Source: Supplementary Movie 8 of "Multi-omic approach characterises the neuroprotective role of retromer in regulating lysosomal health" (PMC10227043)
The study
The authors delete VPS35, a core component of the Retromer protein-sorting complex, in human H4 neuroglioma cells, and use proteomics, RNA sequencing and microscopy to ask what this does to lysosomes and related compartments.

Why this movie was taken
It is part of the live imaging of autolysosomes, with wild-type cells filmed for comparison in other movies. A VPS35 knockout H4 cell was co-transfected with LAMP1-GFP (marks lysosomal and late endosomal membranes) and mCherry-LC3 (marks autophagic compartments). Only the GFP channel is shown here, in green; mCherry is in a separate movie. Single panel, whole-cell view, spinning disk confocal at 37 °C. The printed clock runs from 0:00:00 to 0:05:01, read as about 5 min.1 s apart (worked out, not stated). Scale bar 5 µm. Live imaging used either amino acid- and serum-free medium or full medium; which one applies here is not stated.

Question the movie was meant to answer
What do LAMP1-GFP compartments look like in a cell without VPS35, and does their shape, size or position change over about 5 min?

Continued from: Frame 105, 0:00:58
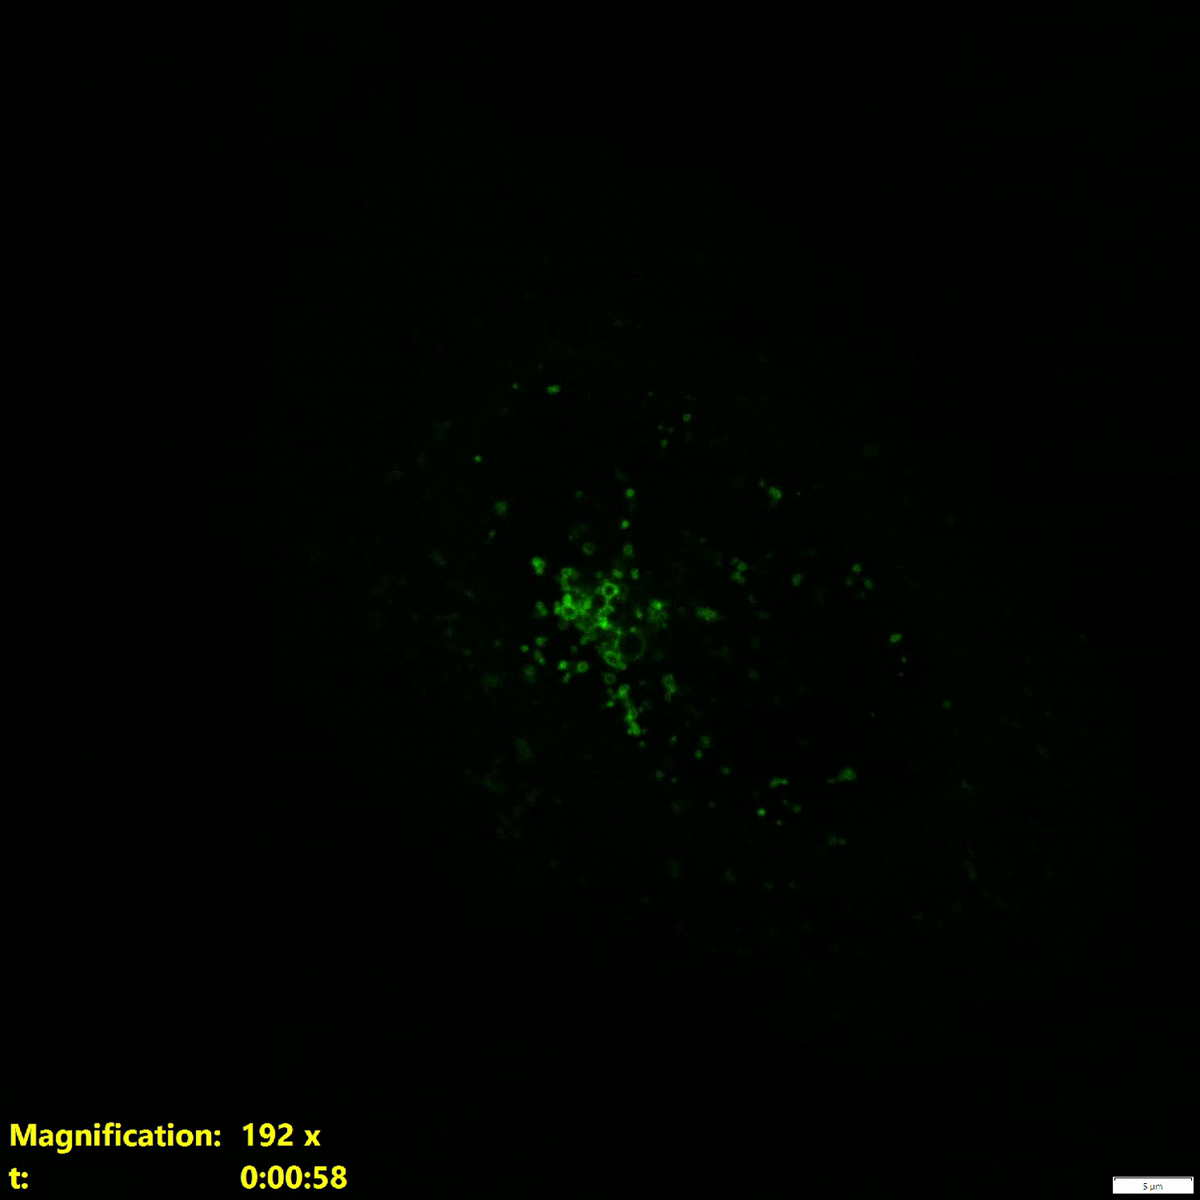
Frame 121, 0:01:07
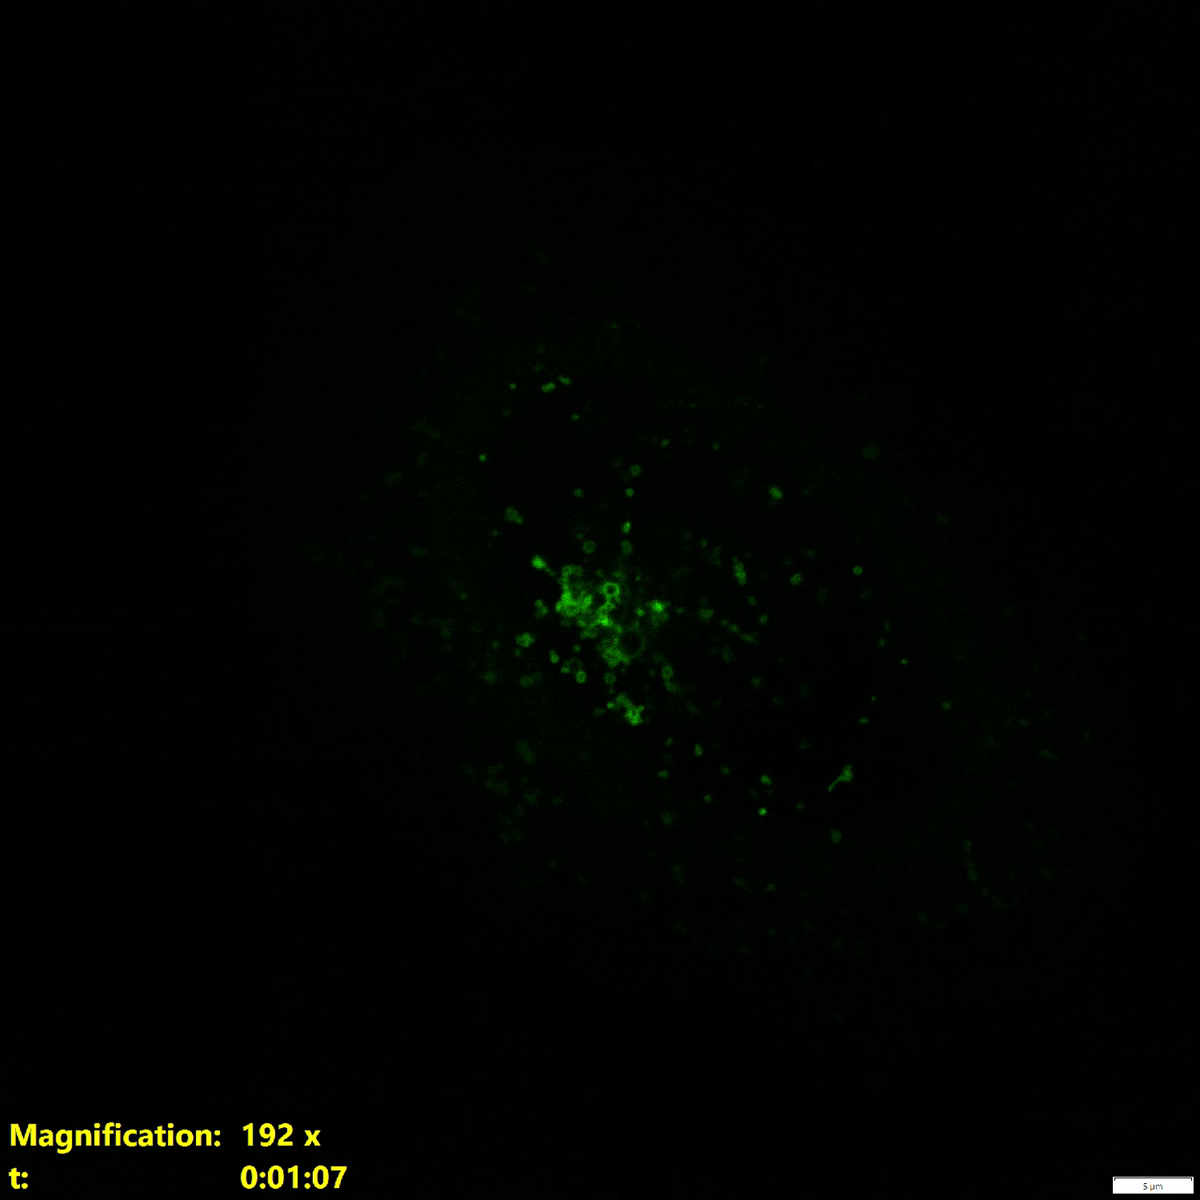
Lysosomes in this VPS35-null cell now show more tubule-like shapes, while the cluster core and the vacuole near 2 µm still hold their places. Toward the nucleus-sized dark area beside the cluster, a compact LAMP1 body gives way from about 1:02 to a faint, broken line roughly 3 µm long. A membrane tubule pulled along a microtubule could look like this, but the beads fit small lysosomes spacing out in file equally well. Farther out, the tailed body keeps its bulb while the tail thins and lengthens slightly, to just over 2 µm in all by 1:07. It has kept this form for over ten seconds, making a true tubule more plausible here; fission is not seen.

The finger remains a beaded hook rooted in the cluster. From about 1:05 a thin row of LAMP1 beads also reaches toward it from the compact body lying just beyond, bridging the two by 1:07; small lysosomes in file or a thin tubule would both fit. The lower-flank chain shortens into a clump mostly after 1:05, while the docked ringed lysosome regains a visible lumen beside its neighbour and moves back inward, favouring contact over fusion.

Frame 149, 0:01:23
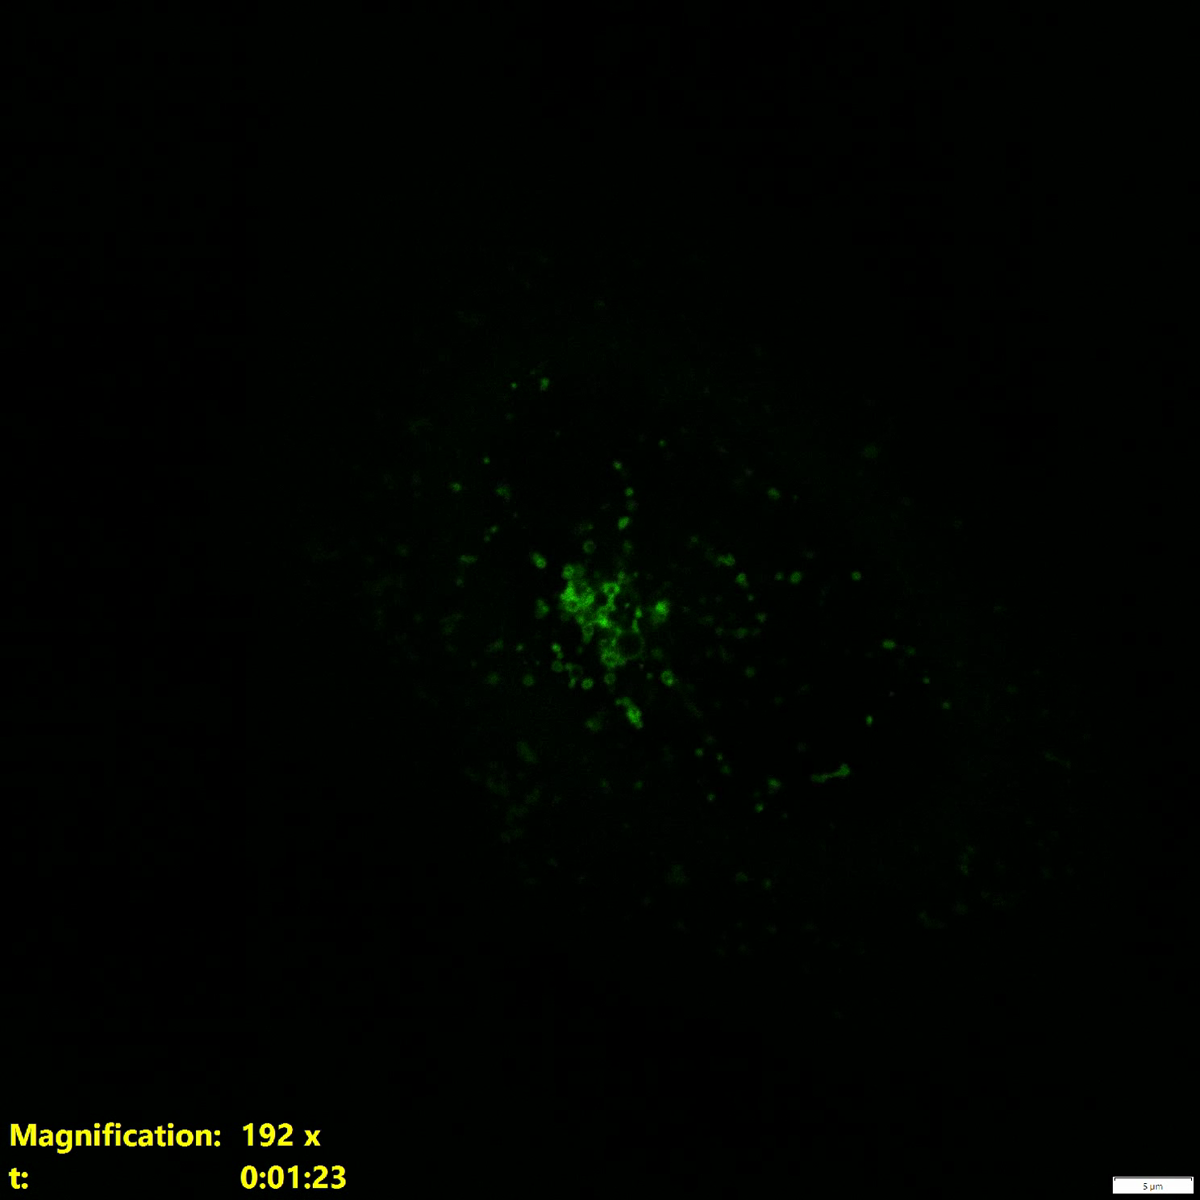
One peripheral lysosome in this VPS35-null cell keeps a thin extension of its LAMP1 membrane for the whole interval, the best case so far for a real tubule. By 1:10 its tail, at the end nearer the cluster, has swung round and body plus tail reach about 2.5 µm; it then bends, straightens and varies by a few tenths of a micrometre without losing its bulb. Motors probably hold the tail under tension along a microtubule. No bud is seen to detach, so lysosome re-formation is not shown.

At the cluster's edge, the thin bridge to the finger is gone by about 1:08, leaving the compact body separate. The finger itself is still a hook at 1:13, then its stalk is lost by about 1:17 and adjoining bodies lie against the cluster. After about a minute of persistence, that could be a tubule retracting or tethered neighbours closing up. The broken line beside the cluster gives way to scattered puncta, favouring separate lysosomes there. The lower-flank clump loses its side branches and packs into a narrower body.

The vacuole keeps its size and place. A small rod of LAMP1 membrane now meets its rim, clear from about 1:18, probably small lysosomes docking or merely lying alongside; with the ring still round and no change in size, nothing shows fusion.

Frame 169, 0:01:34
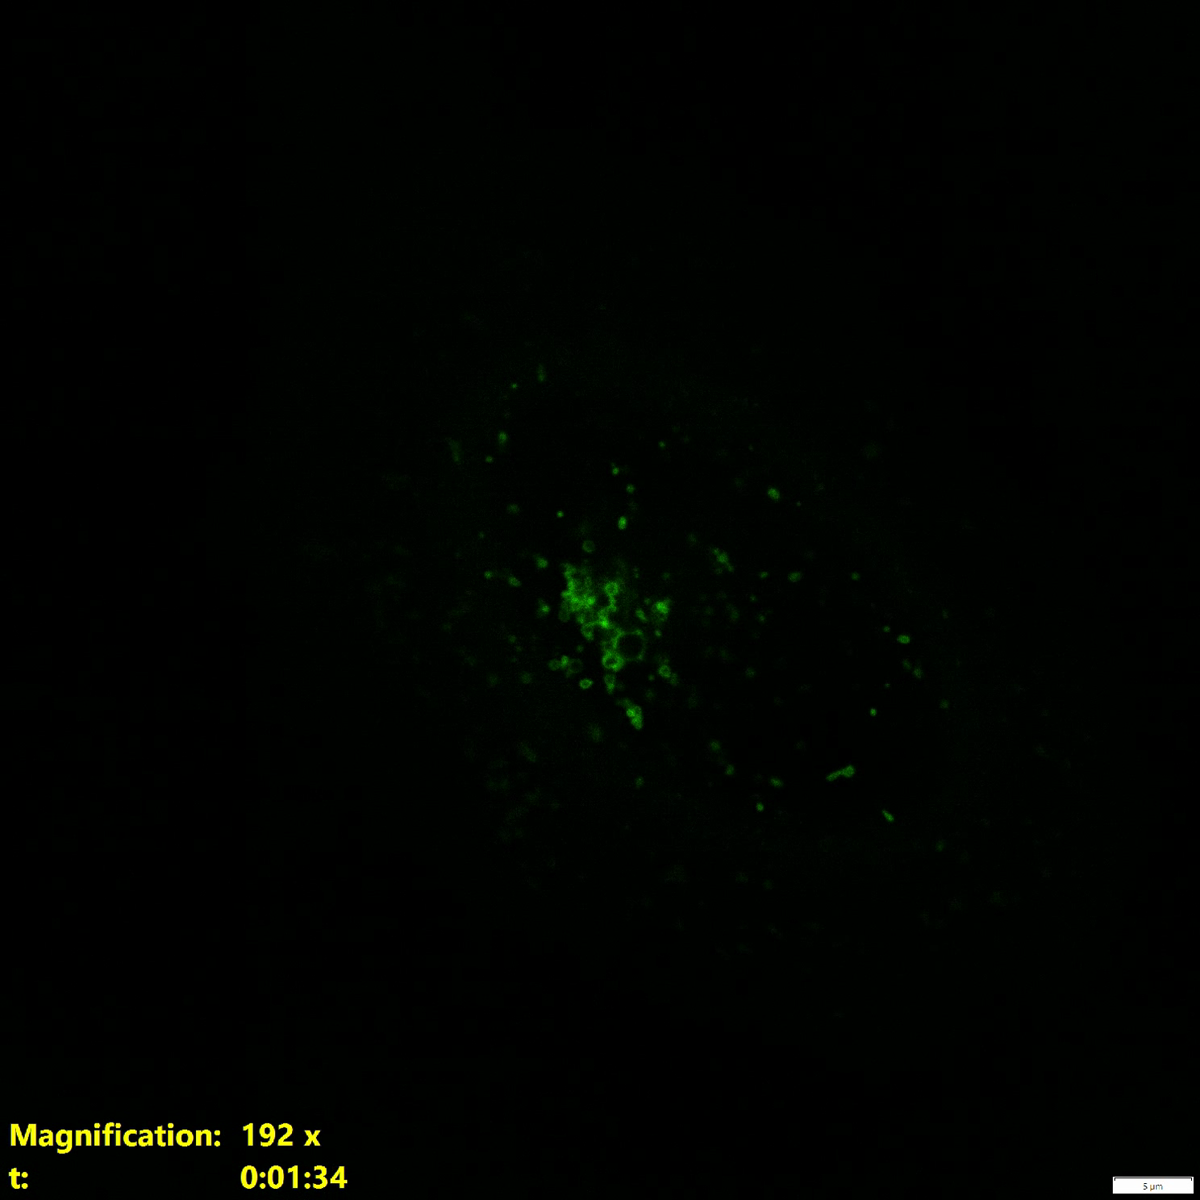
The tailed peripheral lysosome now takes back its extension: the bulb stays nearly in place while the tail draws in mostly after 1:30, leaving a stubby rod roughly 1.7 µm long. Retraction toward an anchored body fits a tubule losing its motor grip and recoiling under membrane tension, though tilting out of focus could shorten it too. No detached fragment appears, so this tubule probably did not release a new lysosome here. Nearby, a short LAMP1 body seems to travel roughly 2–3 µm inward after about 1:28 and slow by 1:32, probably a dynein-driven run.

The vacuole loses the rod at its rim by about 1:26, yet keeps its size and place. That contact therefore looks transient, without evidence of fusion. A ringed lysosome beside it now shows a clearer lumen, and the lower-flank clump hints at small adjoining lumens, supporting packed separate lysosomes. Slightly changed focus could contribute, since many faint peripheral puncta also dim.

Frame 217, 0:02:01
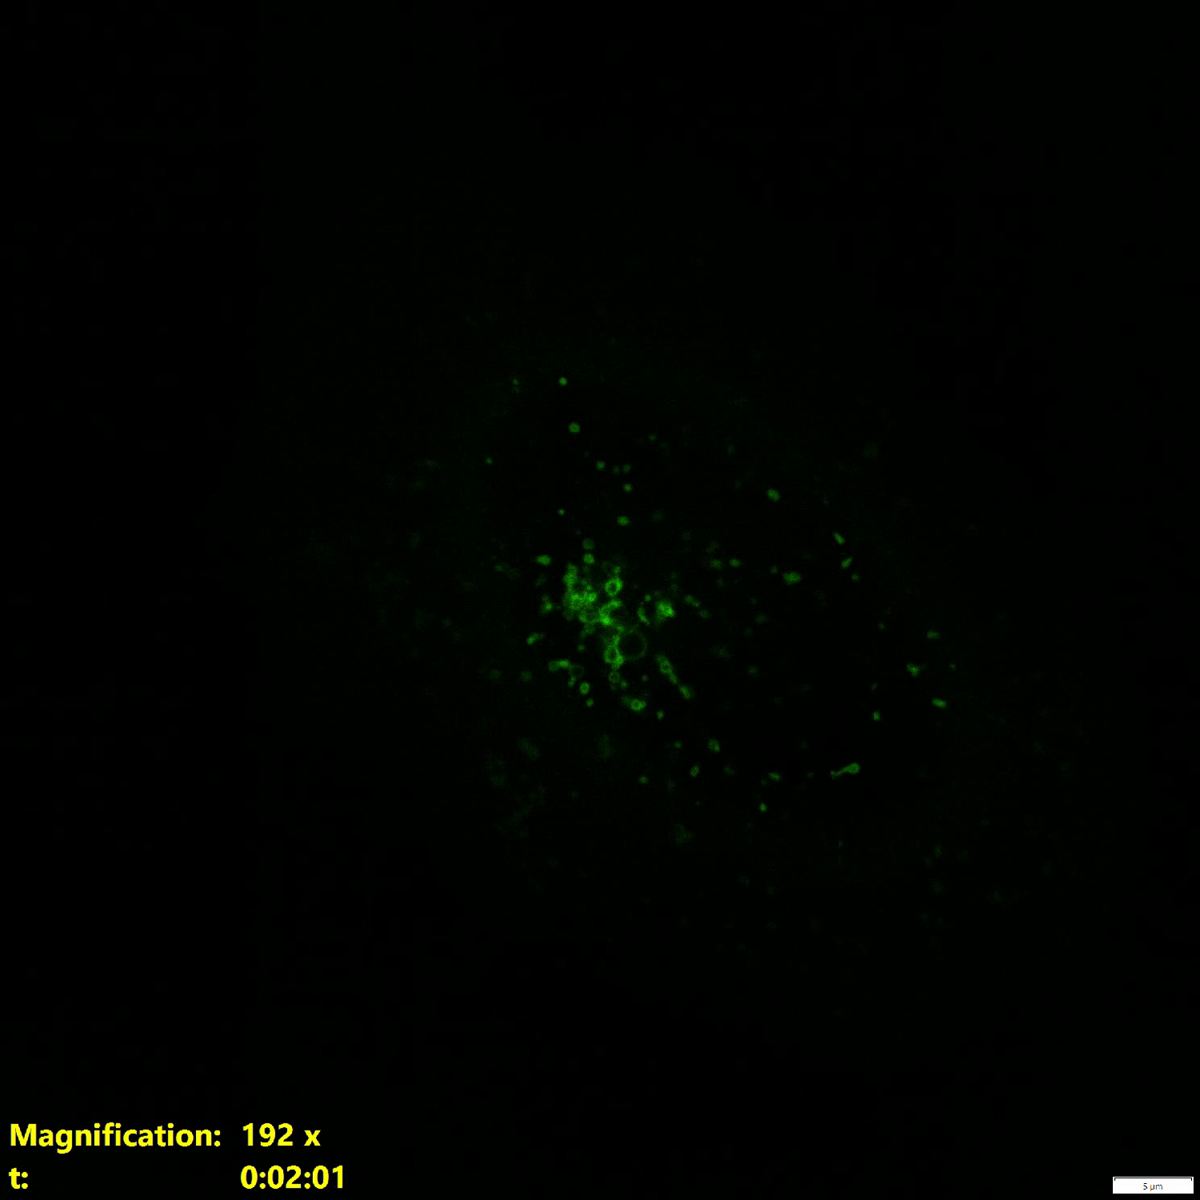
The lysosomes in this VPS35-null cell keep reshaping at the cluster's margins, while the core and the vacuole near 2 µm hold size and place. On the flank toward the nucleus-sized dark area, the ringed lysosome that docked earlier stays compact until about 1:52, with a separate LAMP1 body lying just outward of it. By about 1:58 its membrane reaches out to that body, making a line of about 3 µm with a faint narrow link and the neighbour as a terminal bulb. Because the bulb was there before the link, contact between neighbours fits better than one lysosome budding a tubule, although a short outward extension probably helped close the gap.

The lower-flank clump changes late, after about 1:56: its elongated form gives way to a ring with a dark lumen and a short side extension. Probably a neighbour slid away or the bodies turned; fusion is possible but unproven.

The peripheral lysosome's tail draws in until about 1:45, when only faint beads remain beside a round bulb, then reaches out again from 1:47 to about 2 µm in all. The retraction was therefore reversible, consistent with motors gripping and releasing one membrane. A small punctum comes in from the cluster side at 1:44, sits just beyond the tail's tip from 1:50 to 1:54, and then abuts it. Its independent approach suggests a separate vesicle, but a pinched-off piece of tail is not excluded.

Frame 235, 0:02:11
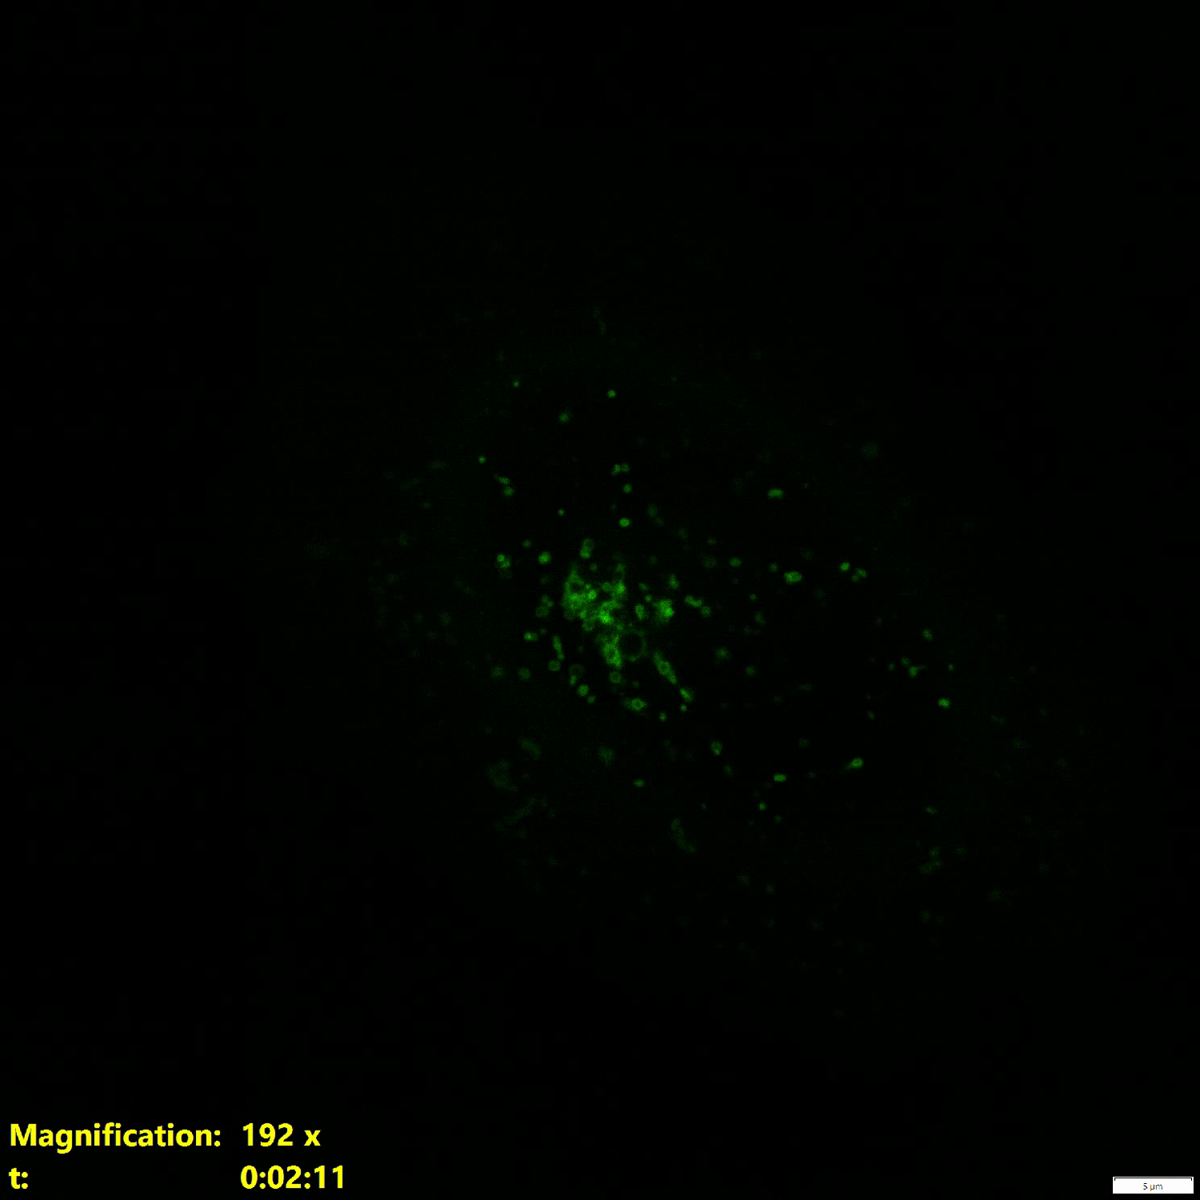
Lysosomes at the cluster's margins are coming apart into separate bodies, while the core and the vacuole near 2 µm hold their places. On the flank toward the nucleus-sized dark area, the ringed lysosome's link to the terminal bulb fades to a gap between about 2:04 and 2:08. Its LAMP1 membrane still tapers toward the bulb, and some signal returns in the gap by 2:10. That fits neighbours losing and regaining contact, or a thin link slackening; the bulb shows no clear departure, so fission is unproven. On the opposite flank, a branched group also resolves by about 2:06 into a short rod and rounded bodies, favouring separate lysosomes.

Farther out, an elongated body appears to run about 1.5 µm toward two puncta by 2:04, then stops, probably a motor-driven run along a microtubule. The tailed lysosome shortens to about 1.3 µm by 2:05, partly regains its tail by 2:10, then shortens again without an obvious fragment.

A core ring becomes indistinct after 2:04, but other core outlines blur too, so a focus shift explains this better than collapse.

